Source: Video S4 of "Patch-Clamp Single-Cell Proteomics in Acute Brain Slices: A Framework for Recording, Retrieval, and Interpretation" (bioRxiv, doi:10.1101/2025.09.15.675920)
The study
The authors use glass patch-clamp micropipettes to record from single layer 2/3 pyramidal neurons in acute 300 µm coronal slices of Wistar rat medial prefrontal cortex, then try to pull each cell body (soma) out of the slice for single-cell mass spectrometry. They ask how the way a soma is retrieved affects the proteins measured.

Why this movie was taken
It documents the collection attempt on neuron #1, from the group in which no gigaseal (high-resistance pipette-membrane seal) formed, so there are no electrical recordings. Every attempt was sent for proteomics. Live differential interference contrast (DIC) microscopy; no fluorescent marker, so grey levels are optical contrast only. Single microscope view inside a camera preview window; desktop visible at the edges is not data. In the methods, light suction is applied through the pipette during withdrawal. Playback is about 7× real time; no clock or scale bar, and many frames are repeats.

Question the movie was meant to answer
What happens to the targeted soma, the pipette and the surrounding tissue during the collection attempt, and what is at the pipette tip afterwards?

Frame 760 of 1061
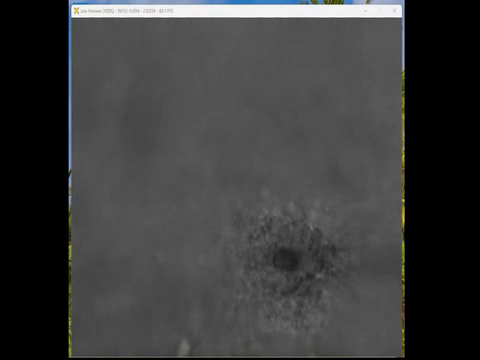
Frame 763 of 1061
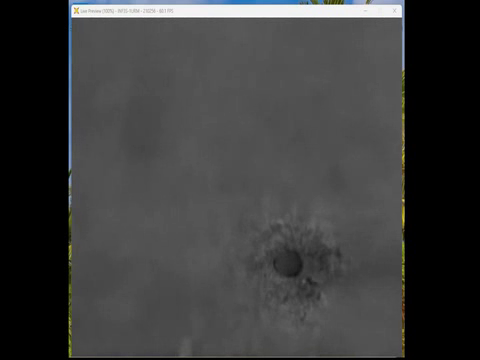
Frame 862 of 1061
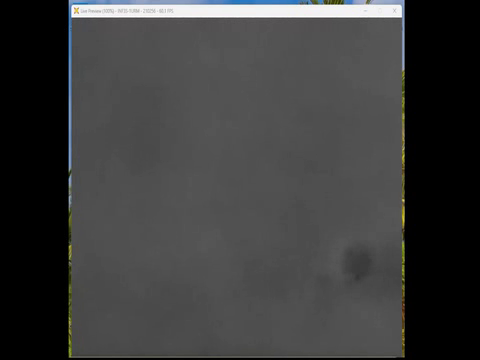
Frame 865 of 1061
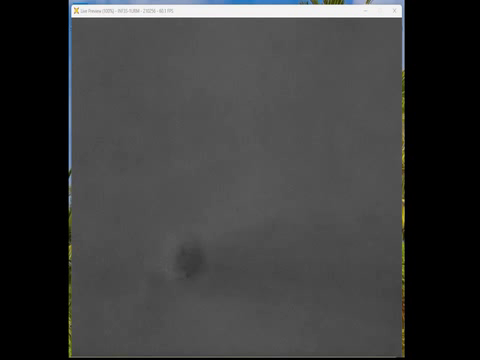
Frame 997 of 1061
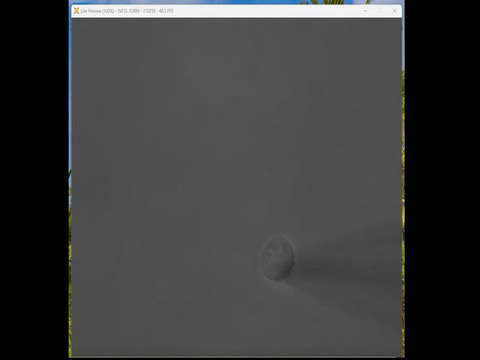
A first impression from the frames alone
The body looks wider once the tissue collar is gone. Seen: by eye on the contact sheets, the body is a near circle while in the mound (661-763) and perhaps smaller still inside the last collar (785). It is clearly broader, and oval, once no collar surrounds it (815, 996, 1026). The notes treated size as constant. Inference: an anchored soma pulled upward would lengthen in depth and narrow in the image plane, then recoil when its last attachments fail. The widening would then mark detachment between 785 and 815, a moment the summary calls unresolved. Osmotic swelling of a sheared, leaky soma is a second possibility, and it would matter for protein loss. The dull alternative is that the earlier planes cut only the narrower top or bottom of the body.

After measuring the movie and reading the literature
Pulled-out neuron looks longer after leaving tissue
In one movie, a neuron's cell body pulled from a brain slice changes from a near-round to an oval outline shortly after its collar of tissue disappears, but the movie cannot separate a real change of shape from a change in focus or tilt, and the one other testable neuron did not do it.

The test that would settle this, a z-stack of the cell before and after release, does not exist. What follows rests on one cell, and the only other testable cell did not repeat it.

The first reader saw the retrieved body look wider once its tissue collar had gone, and suggested elastic recoil marking detachment between frames 785 and 815.

The later outline is larger. Usable contours give about 25-34 by 23-29 px while the body sits in lifted tissue, and 43-47 by 31-36 px when it hangs free and sharp. The timing does not fit. At 809-819, with no collar in the focal plane, the outline is still 34-37 by 30-33 px. The oval appears only at 845-849, after a stretch in which the operator was focused on the tip and the body was a blur.

Focus is the main confounder. The same free body, defocused, traces at 30x27 (863), 33x31 (873) and 30x25 px (1021), then 43x33 at 1025 as focus returns. The small dark discs at 745-761 look like that defocused body. This control is incomplete: collar-stage edges are mostly sharper than those of the defocused free body, so blur alone does not account for them, and a section away from the widest level, or a different pose, is needed.

One residual survives. Pairing frames by the blurred pipette shaft (r = 0.985-0.987), the height rises from 39-41 px at 813-821 to 45-49 px at 845-849. The lower edge stays and the upper edge moves about 8 px. From 815 to 849 the minor axis does not grow, though it exceeds its 697-805 values by 3-7 px. One-sided lengthening, while the body moves from under the shaft to beside and then in front of the mouth, fits an oval cell tipping or sliding into the plane (inference; about 58% together with focal section). Recoil at a later, unseen release remains possible (about 27%).

Swelling is disfavoured: sharp free frames do not grow, 45-47 px at 847-855 and 43-44 px at 995-1025.

In Video S1, neuron #4 measures 31-34x26-28 px in tissue and 31-36x21-27 px free: 0 of 1. Videos S2 and S3 are not testable.

The passages and figures I examined do not report shape during withdrawal. Patch-seq protocols already describe stretched processes and membrane breaking during extraction.

Verdict: a real change of outline in one cell, mis-timed by the first reader, most probably focal section and pose, with recoil unproven. Low interest.

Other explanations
1. Elastic recoil on losing a last tether (about 27%). For: the lengthening falls within about 25 source frames soon after the collar goes and is present at matched pipette focus; both axes are larger than at 697-805. Against: no step in the proposed 785-815 window; from 815 to 849 only one axis grows, where release of stretch along depth should widen both (inference); no tether is seen breaking; Video S1 shows no widening (0 of 1).
2. Osmotic swelling (about 7%). Against: no growth among sharp free frames from 847 to 1025. The fall to 40 px at 1057 may itself be focus, so it is not counted. No dye or volume test exists.
3. Material returning from the pipette (about 4%). For: structure lies inside the mouth at 827-841 and 919-987. Against: a tongue about 10 px wide looks too small for a 25% volume rise (estimate).
4. Tracing or compression error alone (about 4%). Against: two edge methods agree in direction. For: they differ by about 4 px at 813-821.

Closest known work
Nearest: PMC7757288 (opened by keyword), Patch-seq of small interneurons. Same: the extracted cell may stay joined to the slice by stretched processes, must be pulled slowly until visibly separate, and is inspected by moving the focus up and down; a smooth ball can change to a defined nucleus shape. Differs: the passages read give no diameter series and no lengthening on release.
PMC8428855 (opened by keyword). Same: membrane stretches round the extracted nucleus, then breaks; swelling is noted during recording. Differs: nucleus extraction, with swelling attributed to internal-solution osmolarity.
PMC12458218 (not opened) is version 1 of the source. PMC5509708 and PMC11304297 (openings only) collect neurons by patch pipette for mass spectrometry.
Left as new: only one unexplained one-axis lengthening in one movie, with no established cause.

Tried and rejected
Full width of the pipette shadow as a depth gauge: not monotonic, so replaced by correlating the shaft image. Contours at 765-769, 781, 785, 793 and 993 rejected. Matched pair 823/843 gave no height change (38 and 37 px) but the body is too blurred there. Swelling tested over the late time course and not found. Defocus as the whole explanation rejected, because collar-stage edges are sharper than those of the defocused free body. A z-stack, dye or pressure test cannot be run on this movie.

